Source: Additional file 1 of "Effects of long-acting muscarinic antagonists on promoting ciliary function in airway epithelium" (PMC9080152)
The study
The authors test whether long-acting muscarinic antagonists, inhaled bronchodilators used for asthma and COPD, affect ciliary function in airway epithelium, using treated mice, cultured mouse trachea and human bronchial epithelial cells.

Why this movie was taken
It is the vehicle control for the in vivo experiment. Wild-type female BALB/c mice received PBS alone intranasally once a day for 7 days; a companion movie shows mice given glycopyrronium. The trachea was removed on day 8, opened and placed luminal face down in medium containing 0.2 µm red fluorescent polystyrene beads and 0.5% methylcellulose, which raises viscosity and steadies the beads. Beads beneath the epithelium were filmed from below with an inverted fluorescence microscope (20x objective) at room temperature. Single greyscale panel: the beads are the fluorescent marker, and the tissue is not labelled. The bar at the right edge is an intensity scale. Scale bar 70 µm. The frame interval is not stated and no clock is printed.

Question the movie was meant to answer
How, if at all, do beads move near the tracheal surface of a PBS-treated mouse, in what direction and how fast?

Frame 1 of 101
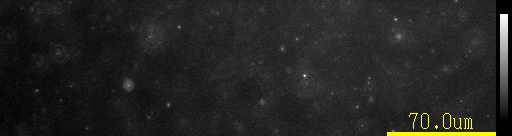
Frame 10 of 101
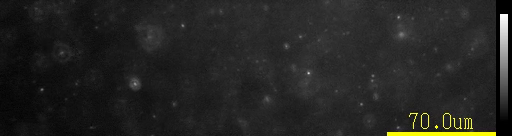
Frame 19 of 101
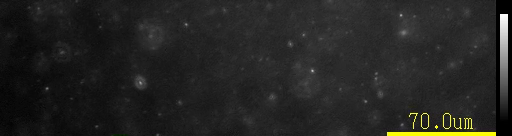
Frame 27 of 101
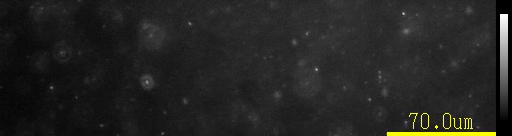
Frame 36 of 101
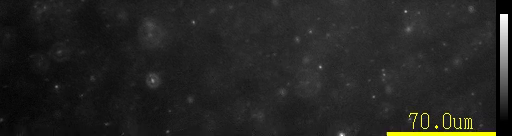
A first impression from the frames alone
A close bead pair turns much faster than the side-to-side flow gradient predicts. Seen: two beads about 3 µm apart start side by side across the current. By the end, the one nearer the fast side leads by roughly 2 to 3 µm. The field-wide gradient (25 to 40 µm over about 87 µm) would produce only about 0.5 µm of lead at that spacing. A third, hazier bead of the row also pulls ahead early. This qualifies note 4, which saw the row as keeping its arrangement. Inference: the beads probably lie at different heights, so the current is strongly sheared with depth, as expected close to a driven surface. Positions were read by eye.

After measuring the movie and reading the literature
Two neighbouring beads slide past each other
In one movie, two fluorescent beads about 3 µm apart above a mouse windpipe drifted steadily past each other by about 3.4 µm, several times what the field's sideways speed gradient predicts; that they rode at different heights is likely but was not measured.

The test that would decide the cause, bead height, cannot be run on this movie. What follows separates what is seen from what is guessed.

Seen: two beads, 3.1 µm apart, were fitted in all 101 frames. The lower one gained 3.4 µm on the upper along the current, at almost the same rate in each third of the clip. Synthetic pairs added to the movie were recovered to about 0.1 µm. The field-wide gradient predicts 0.66 µm. Nearer beads predict up to 1.95 µm, though that value rests on five tracks and is very uncertain. So the first reader's observation holds, with one correction: because the current runs obliquely, the lower bead began about 2 µm behind and ended about 0.9 µm ahead.

It is one pair, but not the only one. Of 12 bead pairs under 10 µm, 7 depart from a planar gradient by more than twice the noise, only 2 by more than three times. In the glycopyrronium movie it is 3 of 6. Some pairs do not depart, and a few move against the gradient.

Inferred: the beads ride at different heights in a current that changes away from the cilia (about 50%). The drift stays constant over 27 µm of travel, as expected if it belongs to the bead rather than the place. A third bead on the fast side is slower than the middle one, which the gradient cannot give, but that bead is faint and the difference disappears in the last quarter.

Against it: the two beads are equally sharp, defocused objects are not sorted by speed, and the pair also separates across the current by about 1.6-1.8 µm, which simple depth shear does not explain. Beads crossing the same spot within 20 frames hardly differ beyond noise, in three pairs, and longer gaps are confounded by flow that slows with time. Cell-scale flow patches, alone (about 30%) or with thermal motion (about 12%), remain open. Thermal motion alone is too small.

The paper's flow figures (1, 2, 3 and 5) give trajectories, pooled speeds and means, with no pair, gradient or depth analysis, and its text has no match for shear, depth or gradient. The pictures in the supplement could not be opened.

Height-dependent bead speed above cilia is already measured in human nasal cells (PMC5510807) and frog skin (PMC7616087). What remains is a small measured example in mouse trachea and a caution: without height, this bead assay may mix layers or local patches. A z-stack would settle it.

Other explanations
(1) Cell-scale in-plane variation of the flow: about 30% as main cause. For: the 5 nearest tracks allow a predicted 1.95 µm; the across-current separation suits a diverging local flow; the plane leaves residual SD 0.045 µm/frame. Against: constant rate over several cell widths; bead C. (2) Brownian motion: about 5% alone; net relative diffusion SD 0.59-0.94 µm, P of 3.3 µm at most 0.0002, but it can add about 1 µm to a steeper local gradient. A mix of (1) and Brownian motion is not excluded: about 12%. (3) Flow changing over time: cannot make two simultaneous neighbours diverge, but it undermines the same-place test; the mean of 32 full-length tracks slows 0.312 to 0.295 µm/frame here and the GLY movie's speeds up 0.585 to 0.651. (4) Bead size or sticking: about 3%. (5) Tracking, drift, splice: under 1%. (6) Rigid bound doublet: rejected, distance grows 3.1 to 4.1 µm.

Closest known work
Nearest opened: PMC5510807 (passages): human nasal ciliated edges, 4.5 µm beads, measured bead speed falling parabolically with distance above cilia. Same: height sets bead speed. Differs: side view with height measured, human cells, no methylcellulose mentioned in the passages read. Also opened in passages: PMC7616087, Xenopus skin, shear above cilia bundles and slow decay with height; PMC12779159, simulated particles at different heights move by different amounts and groups stretch and rotate; PMC7590254, same group's bead assay, no depth or shear match; PMC2654158, mouse tracheal bead transport speed, no pair analysis in those passages. Not opened: PMC5510810 (abstract). Left as new: only the measured relative drift of one pair (plus 12 and 6 close pairs counted) in a mouse trachea assay.

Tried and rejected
Same-place test (different beads crossing within 2.5 µm): rms speed difference 0.020 µm/frame for 3 pairs within 20 frames, close to noise; larger at longer gaps (0.033, 9 pairs), but later beads tend to be slower here (mean -0.0155, 9 of 14 negative), so time change contributes. Not used as evidence for depth. Width and brightness as a height gauge: inconclusive. Defocused blobs: no speed sorting seen. Plane through all 109 tracks including stationary objects: scatter inflated to 0.11 µm/frame, so only smooth, sharp, moving tracks were used. My first version called A-B-C order non-monotonic as strong evidence; after testing by segments it holds for frames 18-75 but not 75-101, and was downgraded. Conversion to µm/s dropped.

